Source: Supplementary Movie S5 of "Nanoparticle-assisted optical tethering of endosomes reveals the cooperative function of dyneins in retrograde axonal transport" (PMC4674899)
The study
The authors film endosomes carried along axons of live dorsal root ganglion (DRG) neurons grown in microfluidic chambers. A fluorescent label is applied only to the axon terminals, and endosomes that take it up are imaged on their way towards the cell bodies. The study asks how the motor protein dynein moves them, and how laser illumination affects cargos carrying different labels.

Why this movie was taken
It belongs to a pair (S4 and S5) showing endosomes without iron oxide nanoparticles, for comparison with endosomes that carry them. One of the pair shows endosomes with WGA-coated quantum dots, the other endosomes stained with the lipophilic dye DiI. The main text and supplement do not make clear which is S5. Single grey-scale panel; bright signal is the label. Oblique-illumination time-lapse; DiI was filmed at 10 frames per second, and quantum dots probably faster. About 362 distinct frames, most shown twice. White scale bar, length not known; no printed clock.

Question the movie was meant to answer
How does a labelled endosome without iron oxide move along the axon during laser illumination?

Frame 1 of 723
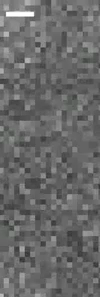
A DRG sensory axon is a long cable of microtubules whose plus ends point toward the terminal, so dynein, which walks toward minus ends, is the motor that brings endosomes home to the cell body. In these neurons the terminals take up label from outside, and the membrane that internalises it becomes a retrograde endosome. If the label is WGA-coated quantum dots, the lectin binds surface glycoproteins and enters with them; if it is DiI, the dye sits in the endosome's own membrane. Several dyneins, working with dynactin and adaptors, usually share one such cargo, and work on axonal transport generally shows runs broken by pauses, with brief reversals when kinesin or an obstacle intervenes. The experiment asks how an endosome without iron oxide travels under the laser, as a baseline for judging whether iron oxide cargos behave differently when illuminated.

At this moment no labelled endosome can be identified in this stretch of axon: the signal is scattered at the level of single camera pixels, with no spot that stands out. The axon itself is unlabelled and presumably runs along the strip's long axis. Most likely the cargo has not yet arrived, although a very dim endosome could be hidden in the noise.

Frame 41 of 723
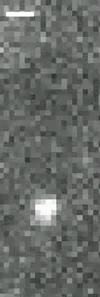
A labelled endosome has entered this stretch of axon and is probably being hauled toward the cell body by dynein. It first shows as a bright patch lingering at the edge of the field, then as faint signals at successive positions along one nearly straight track. Although some of these barely exceed the noise, together they trace a continuous run of almost three scale-bar lengths, with no clear pause or reversal. Entry from outside the field supports the earlier view that the cargo had not yet arrived. I assume this direction is retrograde because only the terminals were labelled.

The endosome then brightens several-fold, but over about five consecutive exposures and nearly a scale bar of travel, while its position still fits the same run. Its signal is therefore not a readout of motor activity. A rise spread along the path is more like a cargo moving into better-lit or better-focused depth of the oblique beam than one quantum dot switching on. Several dots switching on in turn could still do it, so the label remains unsettled.

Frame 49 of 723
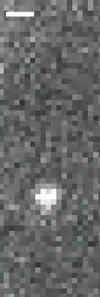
Dynein is probably still pulling the endosome along the same run, but more slowly than it came in. The cargo moves almost half a scale bar further from the edge where it entered, at roughly 70% of its pace during entry, with hardly any sideways drift, as expected if it stays on one microtubule or a tight parallel bundle. It advances at every exposure, so I see no reversal or lasting pause. The slowing is gradual, which could mean fewer engaged motors, a growing load or simply ordinary variation in speed.

Now that the endosome is clearly above the noise, its path can be followed directly, which supports the earlier inference of a continuous run from faint signals. It stays bright throughout, with no dropout like those expected from a few blinking dots. That fits DiI, but also a cargo with many quantum dots, or one whose dots happen to stay on over these few distinct exposures. Transport continues under the laser.

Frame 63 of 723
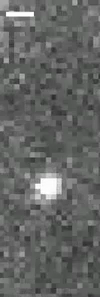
The endosome slows to a full stop and then restarts, so its dynein team loses and regains steady progress within this interval. It gains only about a third of a scale bar in all. Over the first few exposures it coasts down, then does not move measurably for about four exposures, and in the last two it sets off again in the presumed retrograde direction at close to its pace before the stop. I see no resolvable reversal or sideways shift that would show a change of microtubule. The gradual slowing noted earlier was probably the lead-in to this pause.

The cargo stays in place rather than wandering, so it probably remains tethered to its track. Some motors may have detached, or an obstacle or opposing kinesin may have loaded them; one pause cannot be blamed on the laser, since axonal endosomes commonly pause. The signal dips modestly, then rises as movement resumes, without dropping out, so it still does not settle which label this is.

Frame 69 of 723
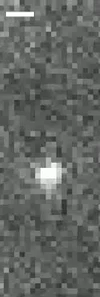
The endosome is moving again, so enough dynein has probably re-engaged, or the opposing load has eased, to pull it onward. It gains roughly 0.4 of a scale bar in less than half the time of the previous interval, which puts its average speed back near that of the earlier run. It advances in the same presumed retrograde direction at every distinct exposure. The last step looks largest, but the difference is under one camera pixel and does not prove a late acceleration.

The motors' slowdown was therefore short and reversible, under the same illumination as far as I can tell. That fits ordinary pausing better than lasting laser damage to the dynein. Resuming with almost no net sideways shift supports the idea that the cargo stayed tethered to its track, although a switch between neighbouring microtubules would be too small to see.

The signal core changes shape and ends somewhat smaller without vanishing, so the label stays unresolved.

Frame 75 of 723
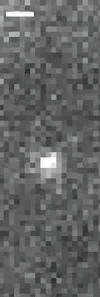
The dynein team keeps hauling the endosome at about the pace it recovered after the stall: the cargo gains roughly 0.4 of a scale bar, close to its gain over the previous interval of equal length. It advances at each distinct exposure with no resolvable reversal and almost no net sideways shift. The restart has therefore held for a second interval, supporting the view that the slowdown was an ordinary, reversible pause and that continued illumination has not stopped the motors. The last step looks shortest, at less than one camera pixel, which might be the start of another slowdown but is equally within position error.

The endosome's signal dims clearly partway through, then largely recovers, while forward movement continues. Brightness and motor activity thus again appear independent. Partial blinking among several quantum dots would explain the dip, but so could slight movement of a DiI-stained membrane in depth, or noise; the label remains open.

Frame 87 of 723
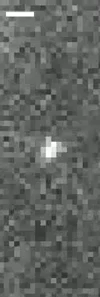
The dynein team pauses a second time and then restarts. For the first half of the interval the endosome barely moves, gaining well under one camera pixel. It then advances about 0.4 of a scale bar in the second half, back at roughly the pace of the two intervals before this pause. The short last step noted earlier was therefore probably the start of this stop.

While stalled, the cargo neither slides back nor wanders sideways by a resolvable amount, so it probably stays tethered to its track until enough motors engage together or an obstacle or opposing kinesin gives way. Two recoveries under the laser favour ordinary stop-and-go transport over accumulating damage, although pauses this short cannot exclude a laser effect on how often they occur.

The signal stays bright through the stall and shrinks somewhat as the endosome moves off, so brightness still does not follow motor activity, and the label remains open.

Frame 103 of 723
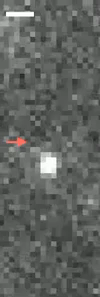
The dynein team stalls and then loses its hold. The endosome first gains almost 0.3 of a scale bar near its earlier pace, then only about 0.15 more over a longer stretch, creeping to a halt just past the arrow. In a single step between consecutive exposures it then drops back about one scale bar, toward where it entered, roughly eight times faster than its forward run, and almost stops there.

Such a jump is too abrupt for ordinary kinesin hauling, so I suspect recoil: the motors probably pulled against an elastic load until they detached together. Lipid droplets that fail to escape an optical trap likewise fall back at high speed (PMC6335402). A stretched membrane link could supply such a load here, and so could a force from the illumination; neither is visible.

This weakens my earlier case for purely ordinary, harmless pausing. The signal dims by about half as the cargo nears the arrow and is much brighter and larger after the jump, back near where it was bright on the way in. A depth change along the path would explain both; dots switching on could too. A second endosome is unlikely, as nothing remains at the stall site.

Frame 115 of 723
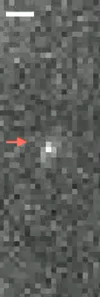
The dynein team has probably re-engaged after the abrupt backward jump and is hauling the endosome forward again, regaining about 0.6 of a scale bar. The cargo hardly moves at first, then advances at every distinct exposure at roughly its earlier run speed, with almost no net sideways shift. Because the backward motion did not continue beyond the jump, a sustained kinesin run looks less likely. Brief detachment and recoil, followed by dynein rebinding the same or a neighbouring microtubule, fits better, though a short kinesin burst is still possible. The motors clearly remain able to work under the laser.

If an elastic link caused the recoil and is still attached, the endosome should meet the load again near its old stall site, which it has not quite reached. Its signal falls sharply on the last step, much as it dimmed there before. That hints at a position-dependent cause, such as the axon's depth in the oblique light, but quantum-dot blinking would also explain it.

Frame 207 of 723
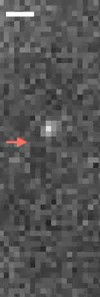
The dynein team is caught in a cycle of pull, stall and release. It first hauls the endosome up to and slightly past its old stall site beside the arrow, where the cargo snaps back almost one scale bar in one step. A second pull carries it about 0.3 of a scale bar past the arrow, where it is held nearly still for several exposures before dropping back about 0.8. A third pull stalls short of the arrow and is lost by half a scale bar. The fourth takes the cargo almost half a scale bar beyond the arrow, and there it slows to a near halt. Each retreat falls mostly within one exposure, far faster than any forward run.

The pulls start near the early running pace and slow as the cargo moves forward, as expected if dynein stretches an elastic load and lets go when it can hold no longer. The stalls do not share one exact position, so a rigid barrier fits poorly; a yielding link or a varying number of engaged motors fits better. Kinesin would have to be unusually fast to make these retreats.

The endosome is bright after every retreat and dim near the arrow, as it was when it first passed through, so its place along the axon, probably its depth in the oblique light, may explain much of the change. Iron oxide is not required for these releases, but the laser's role remains open.

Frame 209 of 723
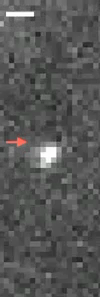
The dynein team loses its hold again, and the endosome snaps back toward where it entered. In a single step between consecutive distinct exposures it retreats almost one scale bar, about seven times its earlier forward pace, with almost no sideways shift. Like the releases before it, this is too abrupt for sustained kinesin hauling at ordinary speed. Recoil of a stretched load after the motors detach fits better, though the load itself is invisible. Nothing remains at the forward position, so a second endosome is less likely.

The landing point lies close to that of the release two cycles before, although this pull reached further forward. The load therefore seems to bring the cargo back to much the same stretch of axon, as an anchor that is fixed or yields only a little would do.

The endosome is again far brighter and larger right after release. Such repeated coincidence is hard to explain by random quantum-dot blinking and favours a change in depth, either because tension drops or because the cargo is back in a brighter part of the axon.

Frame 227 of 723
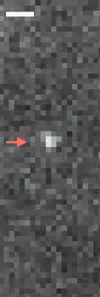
The dynein team has re-engaged almost at once and is dragging the endosome back over the ground it lost, but against rising resistance. The cargo regains about 0.35 of a scale bar over the first four exposures, at roughly two-thirds of its early running pace. It then needs a slightly longer time to gain about 0.15 more, creeping up to its old stall site beside the arrow with no resolvable reversal or sideways shift.

Slowing as it moves forward is what a stretching elastic link would produce, since dynein is known from other work to slow under opposing load. Renewed slowing in the same stretch supports a fixed or slowly yielding anchor, although a local obstacle or fewer engaged motors could look the same.

The endosome's signal shrinks and dims as it advances, with a small recovery before the end. That roughly mirrors its brightening on release and fits a change of depth with position or tension, though blinking is not excluded. The motors still work under the laser, with no iron oxide needed for this slowing.

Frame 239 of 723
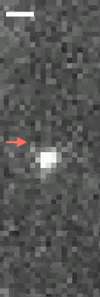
The dynein team pulls the endosome slowly past its old stall site, then loses its hold, and the cargo snaps back again. It first creeps about 0.3 of a scale bar forward over five distinct exposures, roughly half its early running pace. In a single step it then retreats about one scale bar, around eight times that early pace and with little sideways shift. Abrupt release has now ended every pull since the first stall, so chance kinesin runs look still less likely than recoil after motors detach together under load.

The release and landing points lie close to those of the previous jump, within a camera pixel or so. That fits a link with a fixed or barely yielding anchor, which would return the cargo to a similar position. The old stall site is not itself a firm barrier.

The signal shrinks during the pull and brightens strongly on release, again favouring a depth change linked to position or tension over random blinking. The laser's contribution remains untested here.

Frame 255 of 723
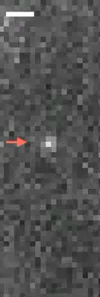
The endosome first slips further back, then its dynein team re-engages and hauls it up to the old stall site again. The extra slip is about 0.45 of a scale bar in one step, so the last retreat was not finished at once. It fits either relaxation of a stretched link continuing or a second detachment, and it means the landing points repeat only loosely.

The motors then recover about one scale bar with no resolvable reversal. They start slowly, reach about twice the early running pace in the middle of the advance, and brake to a creep just short of the arrow. Such speed on slack ground followed by late braking suggests a load that becomes strong only near the arrow. A local obstacle could also do this.

The signal shrinks during the further slip, grows midway through the advance and dims near the arrow. It therefore does not simply track tension: the cargo is brightest at an intermediate place, where earlier retreats also left it bright. Depth varying along the axon explains that better than tension does; blinking remains possible. The motors still pull under the laser.

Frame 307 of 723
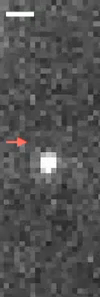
The dynein team pulls the endosome just past its old stall site and holds it there, almost still, for about ten exposures before losing it. The cargo drops back nearly 0.9 of a scale bar in a single step, then a further 0.7 over the next three, slowing to rest about 1.6 scale bars behind the stall. A fast first fall that dies away is what a released elastic link would give, and kinesin hauling is unlikely for the first step. Almost no sideways drift suggests the cargo stays on or near its track.

The recovery of about 0.6 of a scale bar averages roughly half the early pace, and includes a near-halt partway. It is slow even though the cargo is well short of the arrow, so load near the arrow is not the only thing that limits dynein; few motors may have re-engaged at first.

The endosome is dimmer near the arrow, brighter at once after the fall, somewhat weaker at its furthest retreat and brightest again as it is hauled forward to the intermediate place. This supports the axon's depth in the oblique light as a cause of its brightness, over tension. Dynein still works under the laser.

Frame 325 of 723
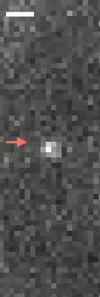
The dynein team pauses, hauls the endosome forward near its full pace, then brakes again before its old stall site. The cargo hardly moves at first. It gains about 0.4 of a scale bar over the next few exposures, close to its early running speed, then very little over the remaining half of the interval. It halts roughly a quarter to a third of a scale bar short of the arrow, without resolvable slip-back or sideways drift.

A good run followed by braking in the same stretch fits a load that grows as the cargo nears the arrow. A local obstacle fits equally well, and the initial pause shows that the motors also stop away from this site.

The signal shrinks sharply during the advance and weakens a little more while the endosome barely moves. Depth along the axon is the simplest cause, with rising tension or blinking as possible additions. This stall alone cannot be blamed on the laser.

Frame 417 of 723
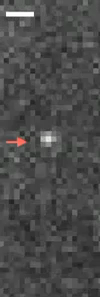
The dynein team goes through two more rounds of pull and release around the old stall site. It first creeps the endosome slightly past the arrow and holds it there for several exposures. The cargo then slips back about 1.2 scale bars over three steps, each at least twice the forward pace and the last the largest, as if motors let go in stages. Dynein recovers about 1.5 scale bars, starting near the early pace and slowing progressively as the cargo passes the arrow, until it almost stops nearly half a scale bar beyond. There it is lost again, falling about 0.8 of a scale bar in one step and a little further after that, and is hauled back just past the arrow.

Crossing the site twice shows that the stop at frame 325 was no firm barrier. A pull that slows steadily with distance fits rising load on the motors, and the single-step fall fits recoil; the staged one leaves more room for kinesin.

The signal is strongest after both retreats and weak at forward positions, repeating at each place roughly what it showed before. That favours depth along the axon over random blinking, although a link under tension changes with position too. Repeated recovery argues against permanent dynein damage by the laser.

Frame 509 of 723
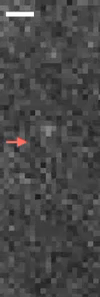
The dynein team works the endosome to about half a scale bar past the arrow, loses it, hauls it back and then nearly holds it there. The release begins with a shift of about 0.4 of a scale bar, followed by one of about 0.8 in the next step, and ends roughly 1.4 scale bars behind. After a short rest the motors recover about the same distance, fastest in the middle and slowing beyond the arrow. The endosome then stays almost still at its forward limit until it slips back by about a third of a scale bar. It is not lost this time: dynein regains the ground by the end of the interval.

That small slip suggests that some motors can let go while others keep hold. The recurring forward limit, reached by progressive slowing, fits an elastic load better than a block at the arrow itself.

The signal is strong after the large retreat and brightens modestly with the small slip, so brightness follows position even for a short move. It nears the noise at the forward limit, where positions are less certain. Its strength after the retreat shows that bleaching alone does not explain the weak forward signal. The laser's role remains untested.

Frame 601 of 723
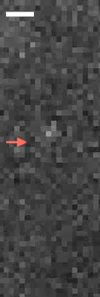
The dynein team is still caught in a repeating cycle of pull and release. Held just under half a scale bar past the arrow, the endosome drops about 1.7 scale bars over two consecutive steps and is hauled back 1.5. It then falls about 0.9 in a single step and recovers, and falls again about 1.05 in a single step, plus a little more, before a third recovery. It ends close to where it began. The forward positions cluster a third to half a scale bar past the old stall site, while the retreats vary more.

The first recovery opens at about twice the early pace, and all three slow strongly near the forward limit, so repeated release has not obviously weakened the motors under the laser. A forward limit that recurs this closely, together with retreats far faster than the runs, fits an elastic load that dynein stretches until it detaches. Kinesin hauling is unlikely for such steps.

The signal is strong after all three releases and weak at every forward position, nearing the noise at the end, and even its brightest moments are now below those of early releases. That pattern fits gradual bleaching added to a depth change linked to position or tension; random blinking explains it poorly.

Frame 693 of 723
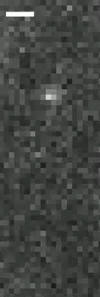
The dynein team is thrown back twice more and then carries the endosome clear of the place that held it. The cargo first drops about one scale bar in a single step and is hauled back to nearly half a scale bar past the arrow. A second, smaller release costs it only about 0.55, leaving it just short of the arrow. This time the motors regain the ground and keep going: the endosome creeps to about 0.7 of a scale bar past the old stall site, further than before, and holds there for several exposures without being released. It then sets off and advances a whole scale bar at or slightly above the pace at which it entered, with no lasting sideways drift.

An escape that grows out of slow creep, with no last recoil, fits a link that stretched or let go, extra motors joining, or a block that was worked past. A permanent fixed tether is now unlikely, and the motors clearly still work under the laser.

The signal jumps up at the first release, sinks into the noise while the cargo is held at its furthest point, and brightens again during the run. Since it brightens while moving forward, brightness is not a simple sign of slack after release; the cargo's depth along the axon would account for most of it, with some flicker besides.

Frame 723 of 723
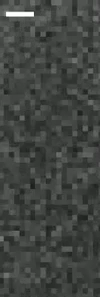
The dynein team now carries the endosome away in a fast, uninterrupted run, and the cargo probably leaves this stretch of axon. It advances about 2.5 scale bars in the presumed retrograde direction over four sampled steps, roughly twice its early running pace, with no resolvable reversal and only slight sideways drift. The last step looks slowest, but the faint signal makes its position uncertain.

Speeding up after escape fits a load that has gone, through a broken link or a passed obstacle, though a different mix of motors or another microtubule could also do it. After so many failed pulls, this argues against lasting laser damage to dynein, while leaving open whether the laser caused the stalls.

The signal almost vanishes early in the run, returns, then shrinks before disappearing within about one scale bar of the far edge. Exit is likely, but dimming is not excluded. Lost tension cannot explain that early dropout; blinking or a depth change can, so the label remains unsettled.

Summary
Dynein carries endosomes toward the cell body along axonal microtubules. Here one labelled endosome, presumed retrograde because only terminals were labelled, enters at the field edge within the first dozen frames and runs in, slowing gradually. It stops briefly around frames 53–59, pauses again between 75 and 81, and creeps to a halt near the arrow by 101. It then snaps back about one scale bar in a single exposure (101 to 103). From there to frame 637 its motors repeat one cycle fifteen times: a forward pull that slows to a stall near or just past the arrow, then a release that throws the cargo back roughly 0.5 to 1.7 scale bars. In twelve releases most of the fall is in a single exposure, several times faster than the forward run; those at 347–353, 443–447 and 519–523 take two or three. There is also one small slip and recovery (493–509). After the last release the endosome creeps further forward than before, holds at 665–681, then runs clear from about 683, at up to twice its early pace, and probably leaves the field by 723. Times are frame numbers only, because the frame rate is uncertain.

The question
The movie answers this partly. Under illumination, this endosome without iron oxide moves in runs and brief pauses, then undergoes repeated stall and release at one site before escaping. Iron oxide is therefore not required for stalls or abrupt backward jumps. The other movie of this pair shows the same saw-tooth motion, and so does Movie S3 of the same paper. The laser did not permanently disable dynein in this cargo. Whether the laser caused the stalls is not answered: there is no dark period, no change in laser power and only one endosome. The label is not confirmed. Steady fading of cargo and background, without the brief near-complete dropouts seen in the other movie of the pair, favours DiI here and quantum dots there; but a supplement caption attaches DiI to that other movie.

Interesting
First, the backward jumps look like elastic recoil after motors detach together. Forward speed falls steadily as the cargo advances, from about 3.5 display pixels per exposure behind the arrow to about 0.5 at the forward limit, as a stretching load would require. Lipid droplets that fail to escape an optical trap also fall back fast (PMC6335402). I am fairly confident these are not ordinary kinesin runs; what supplies the load, a membrane link or a force from the illumination, is a guess. Switching the laser off during a stall, faster imaging of the retreat and kinesin inhibition would test this.

Second, the endosome fails repeatedly within about 0.4 of a scale bar of the same limit, then escapes after a slow creep without a last recoil. A link may have let go, more motors may have joined, or an obstacle may have been passed. I am sure the site recurs, but not of its cause. Co-imaging membrane, microtubules and stationary organelles, with many cargos crossing the site, would separate these.

Third, brightness follows place along the axon: position plus steady fading accounts for about 80% of its variation between frames 61 and 681, and the cargo dims near the arrow even on its first passage. Depth in the oblique light is the likely cause; tension is hard to separate because it also changes with position. Confidence is moderate. Three-dimensional tracking with a stable label would test it.

